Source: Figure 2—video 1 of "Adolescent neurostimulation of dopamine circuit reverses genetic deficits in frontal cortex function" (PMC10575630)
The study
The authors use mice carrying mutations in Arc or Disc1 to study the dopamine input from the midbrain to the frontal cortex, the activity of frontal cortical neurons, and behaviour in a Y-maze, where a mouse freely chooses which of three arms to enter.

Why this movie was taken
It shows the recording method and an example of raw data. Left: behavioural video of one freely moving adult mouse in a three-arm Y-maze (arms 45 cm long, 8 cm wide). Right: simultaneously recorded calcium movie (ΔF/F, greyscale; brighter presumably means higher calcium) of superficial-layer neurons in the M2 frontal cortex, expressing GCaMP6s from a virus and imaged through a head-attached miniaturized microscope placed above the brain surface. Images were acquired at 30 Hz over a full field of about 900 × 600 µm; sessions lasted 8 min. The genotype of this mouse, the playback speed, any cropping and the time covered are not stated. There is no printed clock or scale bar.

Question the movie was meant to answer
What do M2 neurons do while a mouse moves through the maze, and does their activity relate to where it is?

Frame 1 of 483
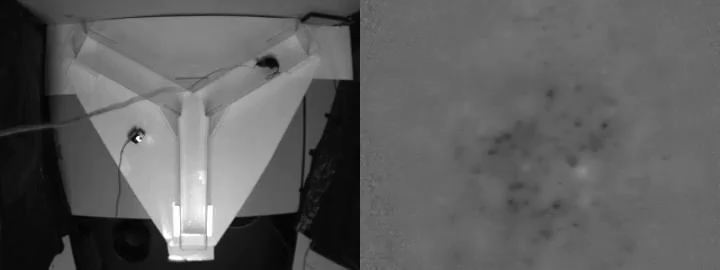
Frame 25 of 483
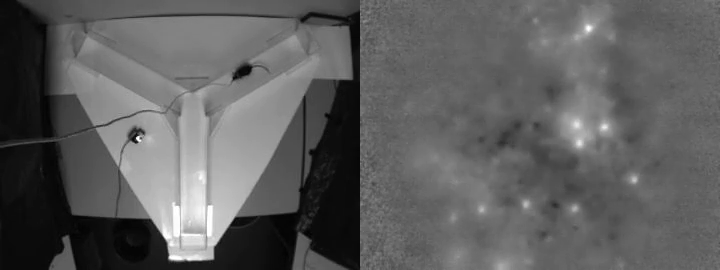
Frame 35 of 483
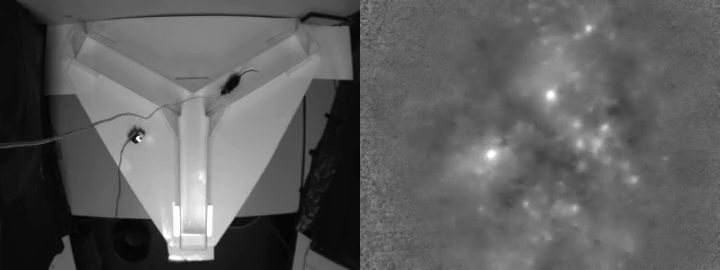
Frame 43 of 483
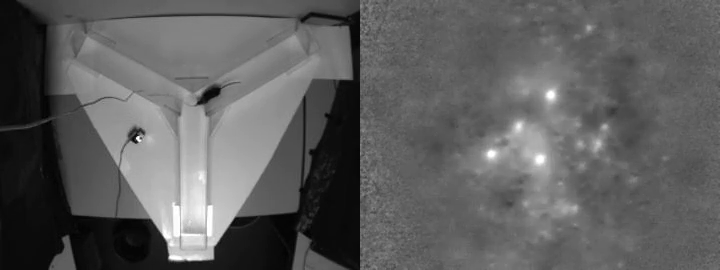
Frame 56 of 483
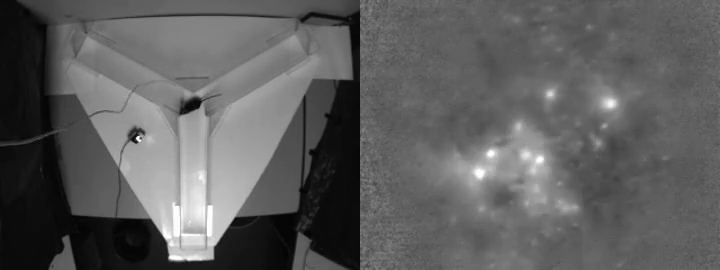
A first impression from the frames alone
M2 recruitment is broad at entries into arms new within the clip and sparse at the return to the arm just left. Frames: the mouse goes from the starting arm to the second arm, back, then into the lower arm. The first transition (25-83) and third (424-454) recruit many neurons. The middle one (244-277), a return to the arm visited one step earlier, recruits little beyond one central site, a distant side neuron and brief flickers. In Y-maze terms the return breaks alternation and the next entry completes it (established scoring). Inference: burst size could follow novelty, the alternation choice or deliberation, rather than junction position. The notes compare arm of origin and speed but not visit history. Only three transitions are seen, the visits before the clip are unknown, and both rich transitions were also slower and began in the same arm.

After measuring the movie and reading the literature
Fewer frontal cells light up on turning back
In one short clip of one mouse, 99 and 64 of 124 frontal-cortex cell sites switched on during two crossings into arms not yet visited in the clip, but only 21 on the single return to the arm just left; with one return and no matched repeats, the clip cannot show that visit history is the cause.

The test that would settle the cause cannot be run: it needs several returning and alternating entries matched for route and pauses, and this clip has one mouse, three crossings and one return.

What is seen. Mice in a Y-maze tend to avoid the arm just left, and M2 helps them do so. Here the mouse goes right, left, right, lower. Calcium onsets appear in 99, 21 and 64 of 124 sites in the reader's windows, and in 87, 23 and 65 in equal windows round the junction. The order holds at three thresholds, for isolated sites, and for sites picked from the return itself; image shifts stay under half a pixel. A fixed pattern in cell-free margins follows the bursts and reverses sign, so grey level and dark cells partly reflect a frame-wide component, but removing it leaves the counts unchanged.

What counts against the strong reading. The return is only moderately quiet, at percentile 0.30 of equal windows. Bursts occur without a crossing: 29 sites at frames 140-168, and 52 at 178-210, spanning departure for the return. Over the paper's terminal-to-terminal trials the counts are 106, 48 and 92. If any two of three crossings may be rich, chance is about 0.05-0.07.

Cause is untested. Both rich crossings began in the right arm and held two movement restarts against one. Onsets rise around restarts overall (P 0.006-0.04), in line with M2 involvement in spontaneous starts (PMC10120783). But restarts outside the rich crossings show no significant excess, and the return has the lowest onset rate in all five speed bins, so neither speed nor restarting is sufficient. That leaves visit history open, fully confounded with route. Two points weaken it: the first crossing cannot be scored for alternation without earlier visits, and the third is richer after the junction than before it, while the paper's selective activity peaks before the centre.

The source paper defines this contrast and tests it over many trials: alternation-selective neurons increase just before the centre in wild-type mice, less in Arc mutants. Of its three example neurons two prefer new arms and one old, and it gives no cell number per entry. Searches found no such report either. Verdict: a correct description of one clip; the general idea is already in the source; recruitment size by entry type remains an untested possibility (0.12).

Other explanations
1. Visit history or alternation choice sets burst size (reader's inference): about 0.22. For: right direction; the gap survives speed binning (5 of 5 bins); the paper reports alternation-selective M2 neurons. Against: one return only; crossing 1 cannot be scored for alternation without earlier visits, leaving one scorable alternating and one scorable returning entry; crossing 3 is richer after the junction than before it (0.94/frame at 15-60 px before, 2.67 after), whereas the paper's selective share peaks before the centre. The cell count and its sign per entry type are not tested in the paper.
2. Route, turn direction, arm of origin, or time in the clip: about 0.18. For: both rich crossings start in the right arm, the return in the left, and both are slower at the junction (1.57, 1.84 vs 3.24 px/frame). Against: mean speed within 40 px is equal for crossings 1 and 2 (1.87, 1.95), and speed bins do not remove the gap. Route is fully confounded with rival 1.
3. Display, motion or global-fluorescence artefact: about 0.05. For: margin pattern tracks bursts. Against: counts unchanged after regression, near-zero margin events, shifts at most 0.42 px, half-decay about 18 frames. Haemodynamics cannot be tested directly. Stray light from the bright lower arm is unlikely, as the burst fades from about frame 450 while the mouse goes on towards it.

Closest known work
Nearest: PMC10575630 (source, opened): same preparation, maze and new-versus-old contrast, tested as single-neuron selectivity over many trials. Left as new, and unproven: that the number of recruited cells per entry is larger for alternating entries, and partly after the centre.
PMC10120783 (opened at passages): widefield calcium imaging, head-fixed mice; spontaneous locomotion starts bring widespread activation and raised M2 connectivity; relevant to the movement-start reading; no maze, no single cells. It also reports that activation falls with increasing locomotion speed.
PMC9121833 (opened at passages): rat medial prefrontal activity in a Y-maze differs between choice runs and self-paced returns; other region, species and task, and returns are to a fixed start.
PMC7320162 (opened at passages): mouse prefrontal-subthalamic rhythms in T-maze alternation; no recruited-cell comparison in those passages.
PMC9915739 (preprint of the source, abstract only).
Searches in checks (titles and abstract openings only) showed no report of larger M2 recruitment on alternating than returning entries.

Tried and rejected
Artefact as full explanation: counts unchanged after regressing out the margin pattern; motion small. Site-selection bias: order holds with sites picked outside the crossings or from the return itself. Double counting of neighbours: order holds for 52 isolated sites. Speed as full explanation: return lowest in 5 of 5 speed bins. Movement starts as full explanation: no significant excess outside the rich crossings. An ensemble shared by crossings 1 and 3: 57 sites overlap, 51 expected by chance (no formal test). The site set of a check, which included margin sites, was replaced. Could not be tested: earlier visits, genotype, playback speed, other sessions, route-matched entries.

